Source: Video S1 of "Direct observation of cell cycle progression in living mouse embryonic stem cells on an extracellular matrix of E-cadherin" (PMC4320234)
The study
The authors make a mouse embryonic stem cell line carrying the Fucci2 cell-cycle reporters, grow the cells on an artificial E-cadherin matrix or on feeder cells, and follow their cell cycle by live imaging.

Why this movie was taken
It films the embryo stage from which the line was derived. Females carrying R26-mVenus-hGem(1/110) were mated with R26-mCherry-hCdt1(30/120) males; embryos frozen at the 2-cell stage were thawed and cultured individually. mCherry-hCdt1 marks nuclei in G1; mVenus-hGem marks nuclei in S/G2/M. Three views sit side by side: transmitted light (left), magenta (middle) and green (right). The panels are unlabelled; magenta is presumably mCherry and green mVenus. An Olympus LCV110 microscope took one image every 32 min for about 74.5 h; a day-and-time clock is printed on the left view. No scale bar is given.

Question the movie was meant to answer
How do the two cell-cycle reporter signals behave, in time and place, as the embryo develops in culture?

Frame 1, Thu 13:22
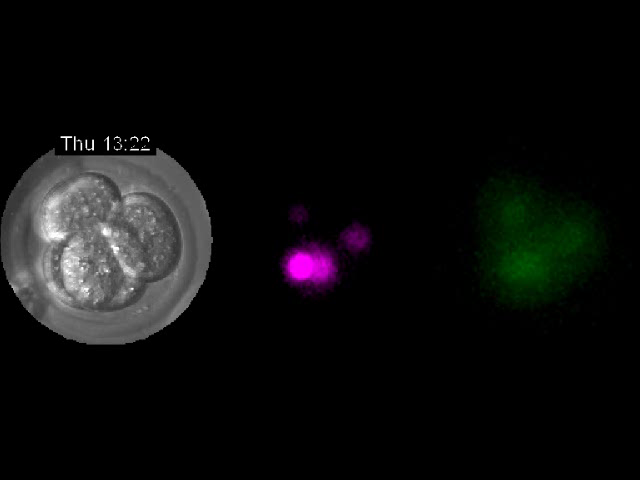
The embryo is a mouse cleavage-stage embryo, whose large blastomeres divide without growing between divisions. Three or four rounded blastomeres with clear boundaries overlap here, and four mCherry spots suggest four nuclei, so it is probably at the 4-cell stage and has not yet compacted.

Each reporter is a protein fragment read out through its destruction. In cycling cells, SCF-Skp2 removes the Cdt1 fragment during S/G2/M, while APC/C-Cdh1 removes the geminin fragment from late mitosis through G1. Nuclei should therefore alternate between mCherry and mVenus. The parentage matters too: mVenus-hGem comes from the mother and could be partly stored in the egg, whereas paternal mCherry-hCdt1 requires transcription from the embryo's own genome, which in mouse awakens mainly at the 2-cell stage. The mCherry signal thus suggests that the paternal allele is already active.

The blastomeres carry unequal mCherry: one nucleus is intense, its neighbour weaker and two are faint. They may differ in cycle phase or reporter accumulation, though depth could contribute. mVenus is weak and spread through the cells, with only vague concentrations, so it may be low-level or maternal reporter, or autofluorescence. No blastomere can be confidently assigned a phase yet; the movie will test whether clear alternation emerges as development proceeds.

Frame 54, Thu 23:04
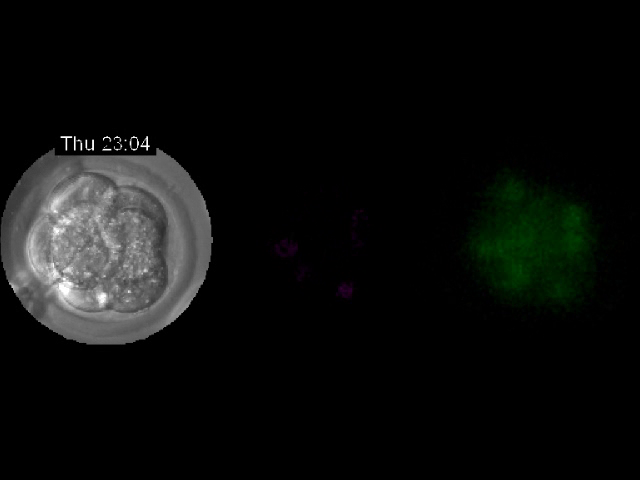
The embryo completes the 4- to 8-cell division, then begins to compact. Early on, mCherry-hCdt1 drops sharply while mVenus-hGem concentrates in nuclei, as expected if SCF-Skp2 destroys the Cdt1 fragment and geminin accumulates in S/G2. This nuclear build-up makes autofluorescence alone an unlikely source of the earlier mVenus signal.

Division is staggered: at 17:41 some blastomeres have already cleaved, while one nucleus still holds mVenus and keeps it until 18:45. Elsewhere mVenus is diffuse, probably from nuclear-envelope breakdown and APC/C-driven loss. That remaining nucleus also keeps faint mCherry, so the reporters do not alternate cleanly.

By 19:50 the embryo has about eight smaller cells. Weak mCherry returns in some of their nuclei, about six by 21:27, and never regains the initial brightness. Short G1 phases, known in cleavage embryos, could limit accumulation. By 23:04 mCherry is fading and vague mVenus concentrations return, suggesting S-phase entry. The cells have flattened together, blurring their boundaries; in mouse embryos, E-cadherin adhesion and cortical actomyosin tension drive this change.

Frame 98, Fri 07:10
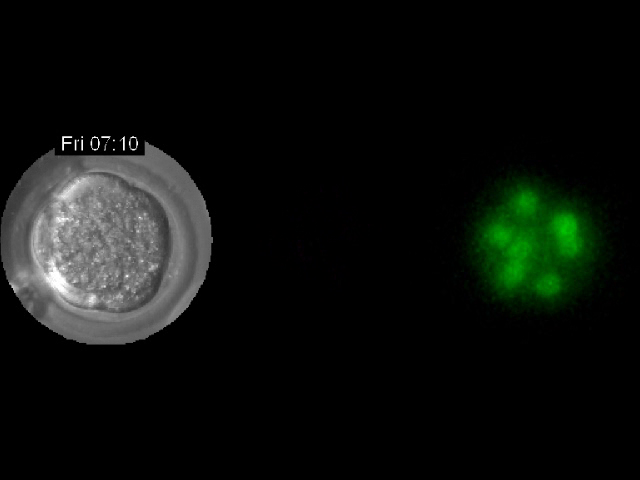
The 8-cell embryo runs through S and probably into G2 while finishing compaction. Residual mCherry-hCdt1 disappears by about 01:46, while mVenus-hGem rises steadily in about seven distinguishable nuclei; an eighth may overlap or lie out of focus. This is the clearest reporter handover so far: with APC/C-Cdh1 off, the geminin fragment escapes destruction and accumulates, while SCF-Skp2 keeps the Cdt1 fragment low.

The nuclei brighten roughly together and none loses mVenus, so no division is evident over these eight hours. G1 therefore seems to occupy only a small part of this cycle. The sustained rise requires new reporter synthesis, probably from the embryo's maternally inherited allele, because mouse embryos degrade most egg-stored mRNA by the 2-cell stage.

Meanwhile the clefts between blastomeres smooth away, mostly by 04:28, leaving a nearly round morula. Adhesion and surface tension can thus reshape the embryo without division, though the overlap with S/G2 does not show that one drives the other.

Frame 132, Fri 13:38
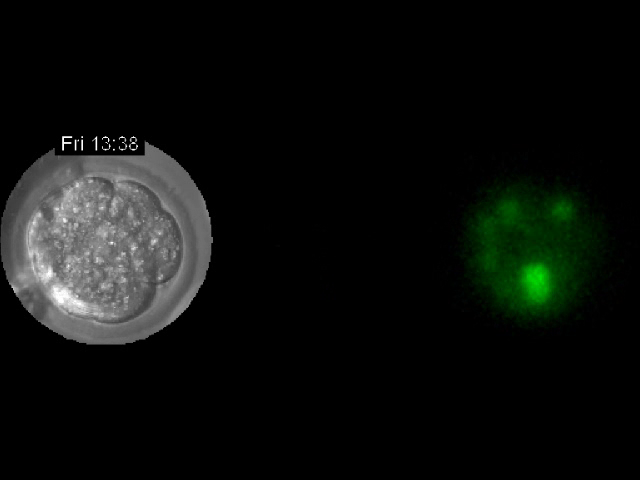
The embryo is going through a staggered 8- to 16-cell division. By 08:14 two nuclei have lost mVenus-hGem, leaving a diffuse glow, while blastomeres on the same side bulge out of the smooth morula. This fits mitotic rounding, in which cortical tension rises and the cell partly withdraws from its neighbours, so compaction is loosened locally and then largely restored by 09:19–10:24.

Other blastomeres follow one by one. At 10:24 one nucleus gives way to a cell-wide haze, gone about an hour later: envelope breakdown releases the reporter, then APC/C destroys it. On the opposite side the brightest patch weakens amid haze at 10:56, and what remains of it is lost by 12:33, probably two overlapping nuclei dividing in turn. Two bright nuclei are left; they stay separate at 12:33 and overlap as one elongated patch by 13:38, when new clefts mark another side. Divisions thus spread over more than five hours.

Faint mVenus nuclei emerge from 12:01, probably early-born daughters entering S phase. No mCherry-hCdt1 appears beforehand, so G1 may be too brief for it to accumulate, although weak expression could also hide it: absent mCherry does not prove absent G1.

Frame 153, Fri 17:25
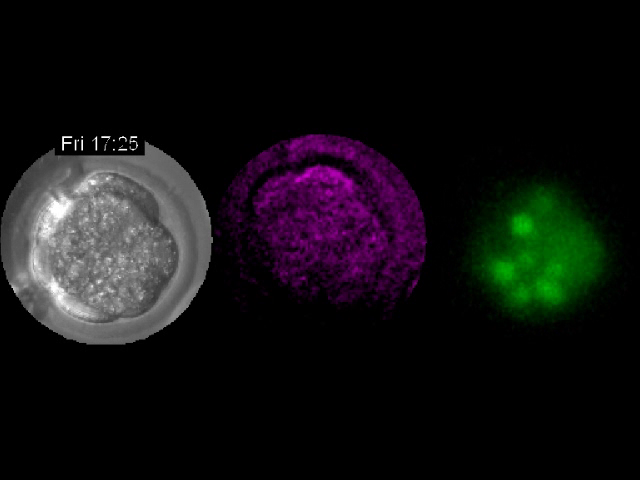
The last blastomeres of the 8-cell generation enter mitosis while earlier-born daughters are already building up mVenus-hGem, probably in S phase. The late bright patch turns two-lobed at 16:20, supporting two overlapping nuclei. One lobe gives way to haze by 16:52 and the other by 17:25, leaving a diffuse glow on that side, where the embryo bulges outward. Envelope breakdown and mitotic rounding explain this best; completed cytokinesis cannot be resolved. The division wave therefore spans about nine hours.

About five daughter nuclei become distinct, brightening gradually as reporter synthesis outpaces destruction. They and the late pair shift around the embryo together, so the whole embryo is turning inside its zona rather than the cells migrating individually.

The sudden mCherry-channel signal at 17:25 is not G1 entry: it fills the surroundings as well as the embryo and marks no nuclei, so it is probably a background or illumination change.

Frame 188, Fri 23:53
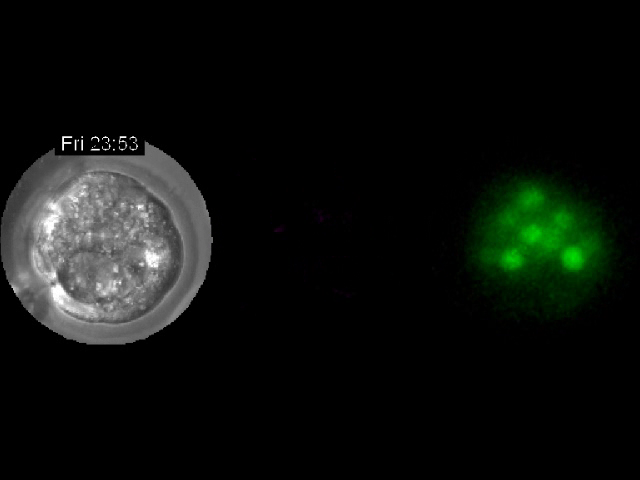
The embryo finishes its late 8- to 16-cell divisions and probably begins the next round before its cells have come back into step. By 18:29 the diffuse mVenus-hGem on the bulging side has cleared and a deep cleft has formed there, consistent with APC/C-driven destruction followed by cytokinesis. At 20:39 a bright nucleus, probably a daughter of an early division, gives way to haze. This is about 12 hours after the first losses, a plausible length for one cycle. Nuclei on the opposite side then drop out too as the embryo bulges there at 21:44–22:48, suggesting further mitoses, though overlap prevents an exact count.

Faint mVenus nuclei emerge from 22:48, probably daughters entering S phase, and the outline is smooth again by 23:53. The rounded, clearer region now visible could be an incipient blastocoel or simply a large blastomere; only sustained expansion would tell.

The mCherry-channel flash is gone by 17:57, supporting an artefact. Real mCherry-hCdt1 may be returning, however: very faint spots appear from 22:48 and reach three by 23:21, all off the bright mVenus nuclei. They are probably newly divided cells in G1.

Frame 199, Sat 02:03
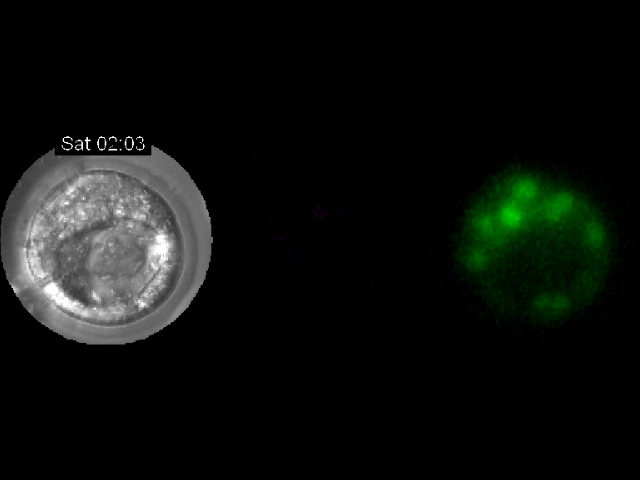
The embryo is cavitating, becoming an early blastocyst. The clear region seen at 23:53 enlarges, most obviously from 01:30, and by 02:03 a matching gap free of mVenus-hGem opens, with nuclei grouped on one side and a few scattered around the rim. That supports an incipient blastocoel over a large blastomere. In mouse embryos, outer cells sealed by tight junctions pump sodium inward with Na⁺/K⁺-ATPase and water follows, partly through aquaporins [PMC12043133]. The embryo now rounds up and fills its zona more closely, as expected if fluid is accumulating.

Division continues meanwhile. One bright nucleus is lost by 00:26 and another by 00:58, each leaving haze that soon fades, probably late 16-cell blastomeres entering mitosis. Other nuclei keep or gain mVenus, so S/G2 cells coexist with dividing ones. The rim nuclei probably belong to future trophectoderm and the cluster includes future inner cell mass, but mVenus reports cycle phase, not fate.

The faint mCherry-hCdt1 spots persist, two beside the mVenus cluster and one at the rim facing it. The rim spot fades as weak mVenus emerges over it from about 01:30, a plausible G1-to-S handover, though overlap in depth could mimic it.

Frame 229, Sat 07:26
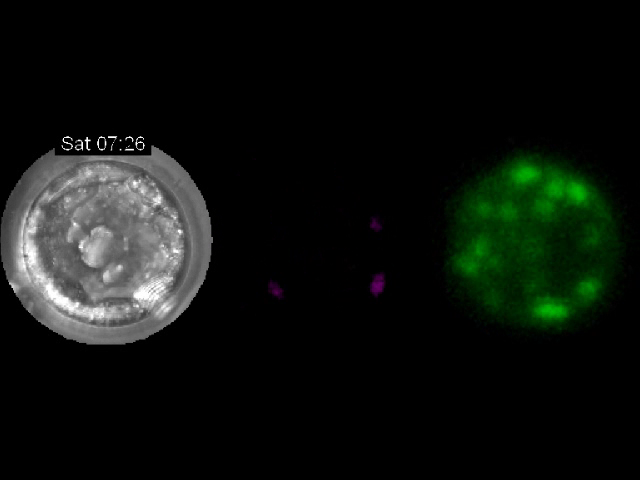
The embryo expands as a blastocyst, and a few of its cells now stay in G1 long enough to accumulate mCherry-hCdt1. The faint spots beside the mVenus-hGem cluster are gone by 03:40, one of them after mVenus had emerged next to it, so those cells may have entered S phase. Elsewhere one new spot emerges by 03:40, a second by 04:45 and a third by 06:22. They persist and generally brighten, so SCF-Skp2 is probably inactive there for hours. G1 may be lengthening in these cells, though stronger expression could contribute. All three lie toward the rim, away from the original mVenus cluster, and are probably trophectoderm. One coincides with an mVenus nucleus, through overlap in depth or a G1/S cell carrying both reporters.

Other cells keep cycling. The brightest mVenus nucleus becomes haze by 04:12, consistent with mitosis, and weak nuclei later appear nearby. The enlarging embryo, with nuclei spread around its rim, fits continued fluid pumping. Rounded bodies appear centrally from 06:22, possibly dividing, dying or extruded cells; neither reporter identifies them.

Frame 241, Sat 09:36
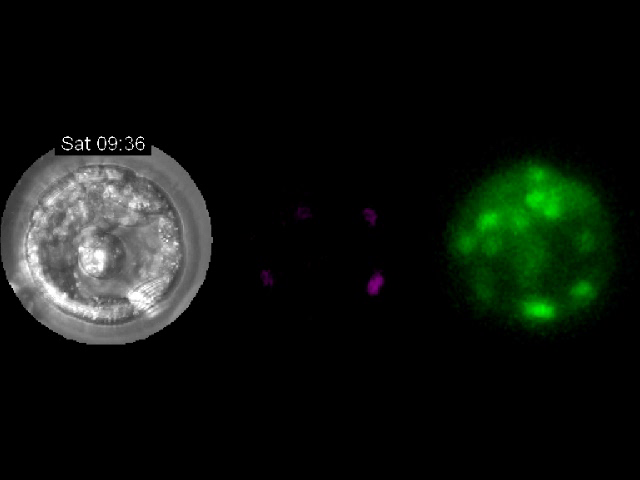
The blastocyst probably undergoes a partial contraction, most strongly on the side holding the main mVenus-hGem group. That side flattens by 09:03, and by 09:36 its nuclei have shifted inward and bunched together while its tissue looks thicker and coarser. The nuclei opposite barely move and a clear space persists, so the cavity has not fully collapsed. Other mouse blastocysts contract when fluid escapes through a leaky or dividing trophectoderm, then re-expand; this movie does not show the cause here.

The nuclei and haze on the affected side brighten within about half an hour. Stacking of cells in depth or refocusing may explain this better than a sudden synchronous advance through S/G2.

The three mCherry-hCdt1 nuclei persist, supporting prolonged G1. A fourth, barely detectable at 09:03, is clear by 09:36: a cell accumulating the Cdt1 fragment, or one brought into view.

The central bodies change shape and give way to one prominent round body with only diffuse mVenus, possibly a dying, extruded or mitotic cell.

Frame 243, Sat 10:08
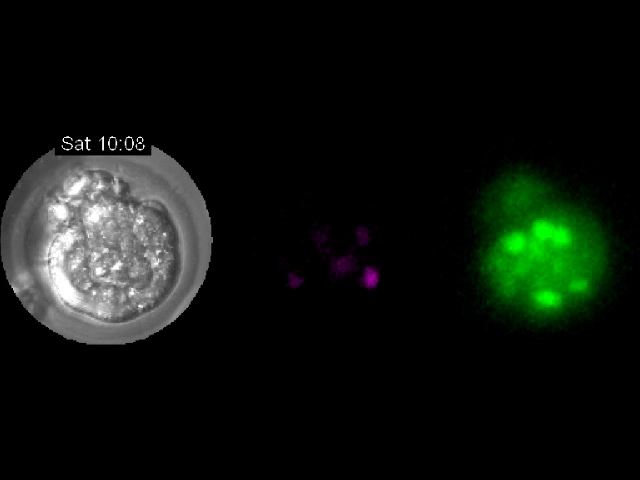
The blastocyst has now collapsed almost completely within one 32-minute interval. The clear cavity is replaced by a granular mass, and the embryo shrinks by roughly a fifth in width, pulling away from the zona to leave a wide gap. The cavity has probably lost its fluid through a leak in the trophectoderm, letting the stretched, contractile cells recoil; pumping reversal or cell-cycle change would hardly act this fast. The partial contraction at 09:36 was probably its first stage.

The four mCherry-hCdt1 nuclei move inward but persist, so these cells appear to be carried passively while remaining in G1. A fifth, blurred mCherry nucleus appears centrally, more likely brought into view than newly switched into G1. mVenus-hGem nuclei crowd together and brighten along with the surrounding haze, supporting cell stacking over S/G2 advance.

One lobe bulges from the mass with only diffuse mVenus where a nucleus had been visible; mitosis, extrusion or defocus could explain it. The central round body is no longer distinguishable.

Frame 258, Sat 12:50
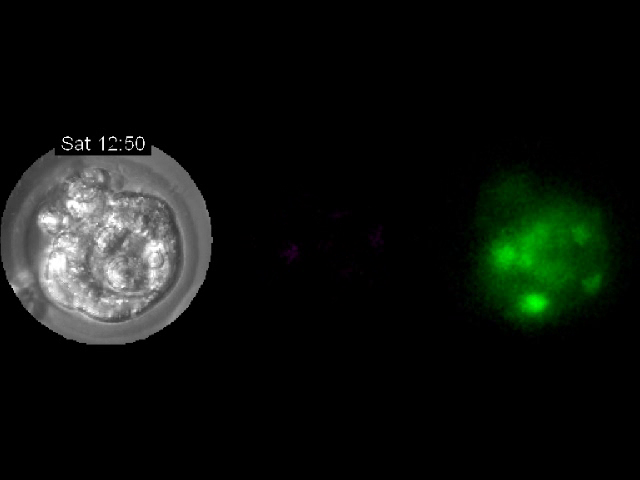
The embryo stops shrinking after its collapse and probably begins to refill: a clearer interior emerges from about 11:45, and by 12:50 it surrounds rounded cells while the main mass is slightly broader. Resumed pumping through a resealed trophectoderm would explain this, but the cavity remains small.

The cell cycle continues. Three neighbouring mVenus-hGem nuclei stay bright until 11:45, become haze together by 12:18 and largely clear by 12:50, probably through mitosis and APC/C-driven destruction. A fourth stays bright, arguing against a general focus or illumination change.

Most mCherry-hCdt1 nuclei fade by 11:45, the brightest between 10:41 and 11:45. That nucleus overlaps a weak mVenus nucleus, so S-phase entry with SCF-Skp2 activation is plausible, although its mVenus does not clearly rise and cell movement could contribute. Prolonged G1 has thus probably ended in some cells; one faint mCherry nucleus persists and another is visible by 12:50.

The protruding lobe resolves into rounded bodies without regaining nuclear mVenus, making extrusion or death more likely than the mitosis I considered earlier.

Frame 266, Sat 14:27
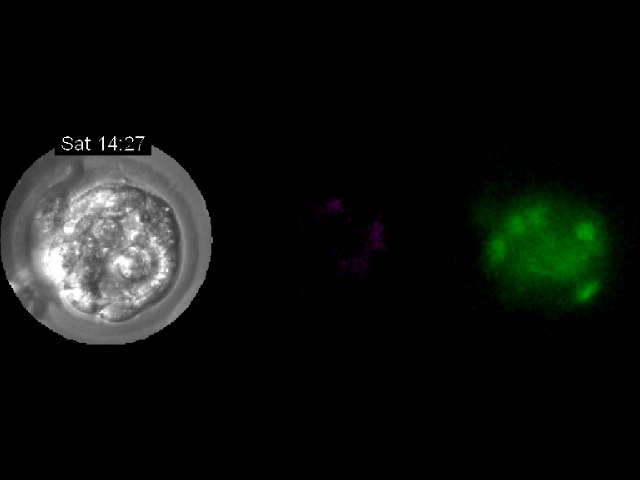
The collapsed embryo keeps cycling as it rounds up, but it does not clearly refill. The brightest mVenus-hGem nucleus, which had stayed bright at 12:50, becomes a cell-wide haze by 13:22 that largely clears by 13:55, as a cleft and small bulge appear there. This fits envelope breakdown, APC/C-driven destruction and mitotic rounding; separate daughters are not resolved. Other mVenus nuclei persist or sharpen, so division remains staggered.

mCherry-hCdt1 strengthens in nuclei at the rim and deeper inside, suggesting more cells are accumulating it in G1, while another spot disappears by 14:27. The strongest overlaps a brightening mVenus nucleus, so a G1/S cell or two nuclei overlapping in depth remains possible.

The clear interior is lost among granular cells by 13:22 and the gap to the zona persists, so my suggestion of refilling was premature. Most of the protruding bodies merge with the mass or leave focus, weakening the case for permanent extrusion or death.

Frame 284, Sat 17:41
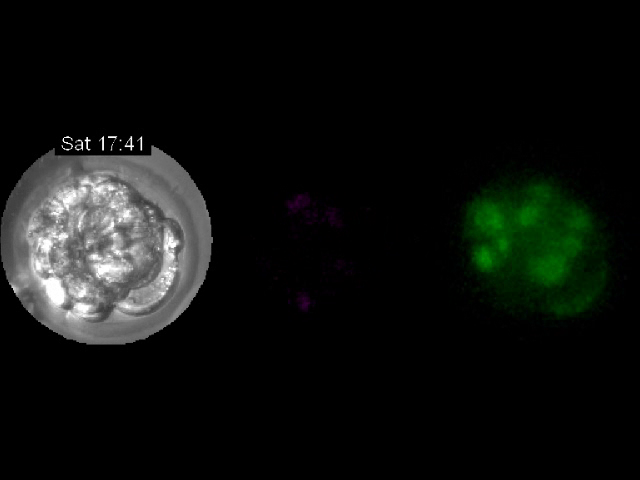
Trophectoderm cells probably keep entering mitosis while the embryo remains collapsed. One flattened rim nucleus, elongated at 14:27, rounds from 15:32 and is compact by 16:37–17:09. By 17:41 its mVenus-hGem becomes haze filling a pale crescent that bulges from the mass. Envelope breakdown fits, but the cell is crescent-shaped rather than rounded, so it may still be stretched over its neighbours or over a small new fluid space. No daughters are resolved.

Another rim nucleus loses its mVenus by 16:37, probably also through mitosis, though it may have left focus. The mCherry-hCdt1 overlapping it fades at about the same time; a cell just crossing G1/S would hardly divide so soon, so I now favour two overlapping nuclei.

A new mCherry nucleus strengthens from about 16:37, near the small bulge left after the 13:22 mitosis. It may be a daughter accumulating the Cdt1 fragment in G1. Elsewhere mVenus nuclei become more distinct, consistent with S/G2 progression. The embryo broadens slightly, but no sustained cavity has returned.

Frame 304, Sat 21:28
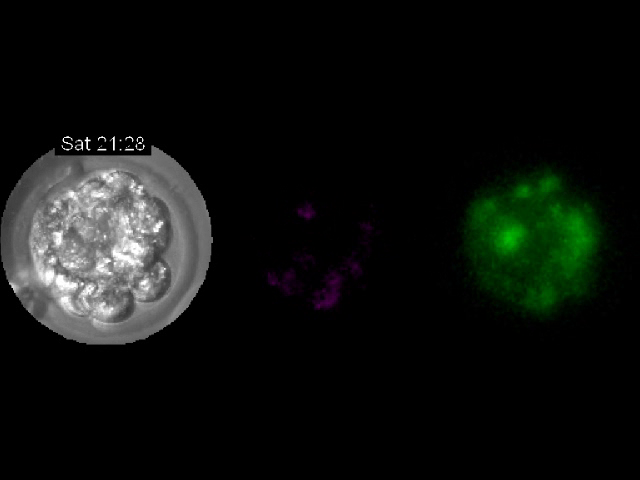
The embryo remains collapsed while its cells keep dividing, and more of them now accumulate the Cdt1 fragment in G1. The pale crescent cell loses its mVenus-hGem haze by 18:14, as expected from APC/C-driven destruction, and the crescent disappears as the mass draws in by 18:46. A rounded lobe stands there from 19:18 with a weak mCherry nucleus, possibly a daughter in G1, although cytokinesis is not resolved. Retraction of a stretched cell or loss of a small fluid pocket could also have contributed.

Other mVenus nuclei are lost: one beside the crescent by 18:14 and the bright one on the opposite rim by 20:56. A group near the rim blurs into broad haze by 21:28, but total mVenus keeps rising, so overlap or defocus fits better than mitosis.

Several mCherry-hCdt1 nuclei emerge along the lobed side. The strongest peaks around 19:18–19:51, then weakens as an mVenus spot appears over it by 20:56 and persists. This is a plausible G1-to-S handover, though nuclei overlapping in depth could mimic it. Refilling has still not occurred, so cycling continues without a maintained cavity.

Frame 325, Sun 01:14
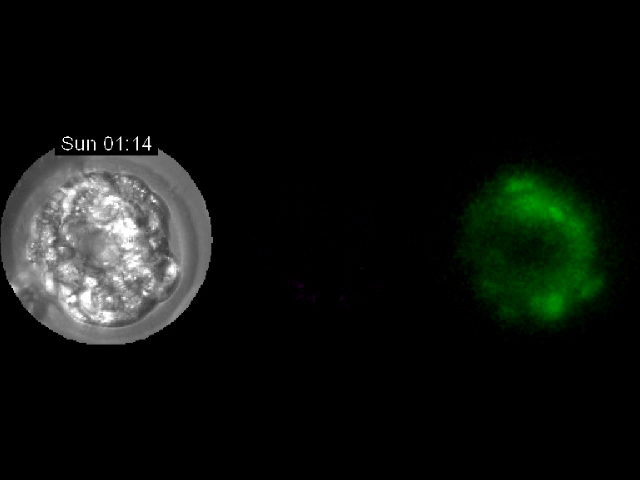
The embryo begins to refill, loses the fluid again, then reopens a cavity. From 22:00 to 23:05 a smooth-edged, clearer region widens and the rim lobes flatten, while two neighbouring mVenus-hGem nuclei draw into one flattened patch. This fits a sealed trophectoderm pumping fluid and being stretched. By 23:37 the region is gone, the mass is about a seventh narrower and clefted, and lobes bulge again: probably a second, smaller leak and recoil. By 01:14 a clear interior coincides with an mVenus-poor centre ringed by signal, better evidence for a new cavity than the transmitted view alone.

The bright central mVenus nucleus survives the collapse, becomes broad haze by 00:10 and is gone by 01:14, consistent with mitosis, although displacement is possible. The blurred rim group sharpens again by 22:33, so its cells were still in S/G2.

mCherry-hCdt1 fades overall, apart from one spot that brightens at the collapse, and is nearly absent by 01:14. S-phase entry could contribute, but no clear mVenus handover shows it, and cell movement out of focus is equally plausible.

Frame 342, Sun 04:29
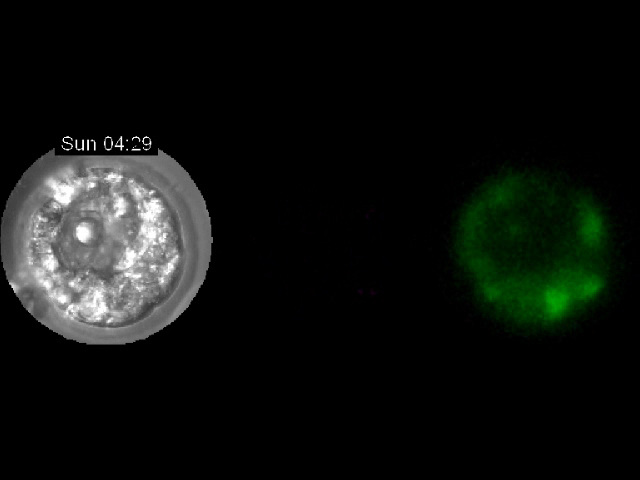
The embryo regains a cavity after one more brief loss and keeps it through 04:29. The clear interior widens by 01:47, but at 02:19 granular cells fill it, the outline notches and upper mVenus-hGem nuclei shift inward, probably a third, smaller leak and recoil. It reopens within about half an hour and enlarges through 04:29, when the rim lobes have flattened into a nearly round outline around a broad, mVenus-poor space. This fits a resealed trophectoderm pumping faster than fluid escapes. Repeated fill-and-leak cycles are known in other blastocysts.

At least one rounded body persists inside the cavity from 02:52 without a clear mVenus or mCherry nucleus, perhaps a dying or excluded cell or a fragment, which revives that possibility for the earlier bodies.

A flattened mVenus nucleus at the upper rim lasts until 03:56 and is gone by 04:29, through mitosis or displacement as the wall stretches. The brightest lower nucleus persists, probably in S/G2. Nuclear mCherry-hCdt1 remains almost undetectable, so refilling is not accompanied by visible G1 accumulation.

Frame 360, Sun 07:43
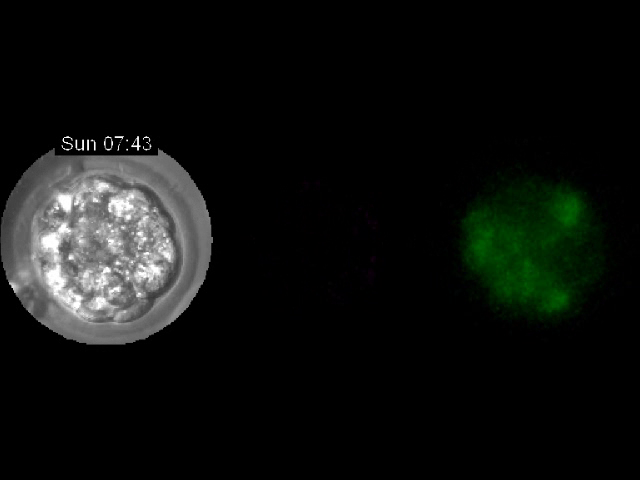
The embryo loses its cavity twice more; the one reopened at 02:52 lasted only about three hours. It narrows slightly to 06:06, then by 06:38 granular cells fill the interior and the rim cells bulge into lobes. By 07:11 a clear space has partly reopened and the outline is smoother; by 07:43 both are lost again. Each switch takes no more than one interval, which fits fluid escaping through a leaky trophectoderm that reseals and pumps but cannot keep its seal. The leak's cause is not visible.

One lower-rim mVenus-hGem nucleus is lost after 05:01, and its brighter neighbour dims amid haze by 05:34. Mitosis could explain this, but a compact spot remains through 07:43, so overlapping nuclei or displacement are possible. The upper rim nucleus persists, broader and shifted inward by the recoil.

mCherry-hCdt1 specks near the rim at 07:43 barely exceed noise, so renewed G1 accumulation is unproven. The round body in the cavity becomes indistinct at 06:38, so its fate remains open.

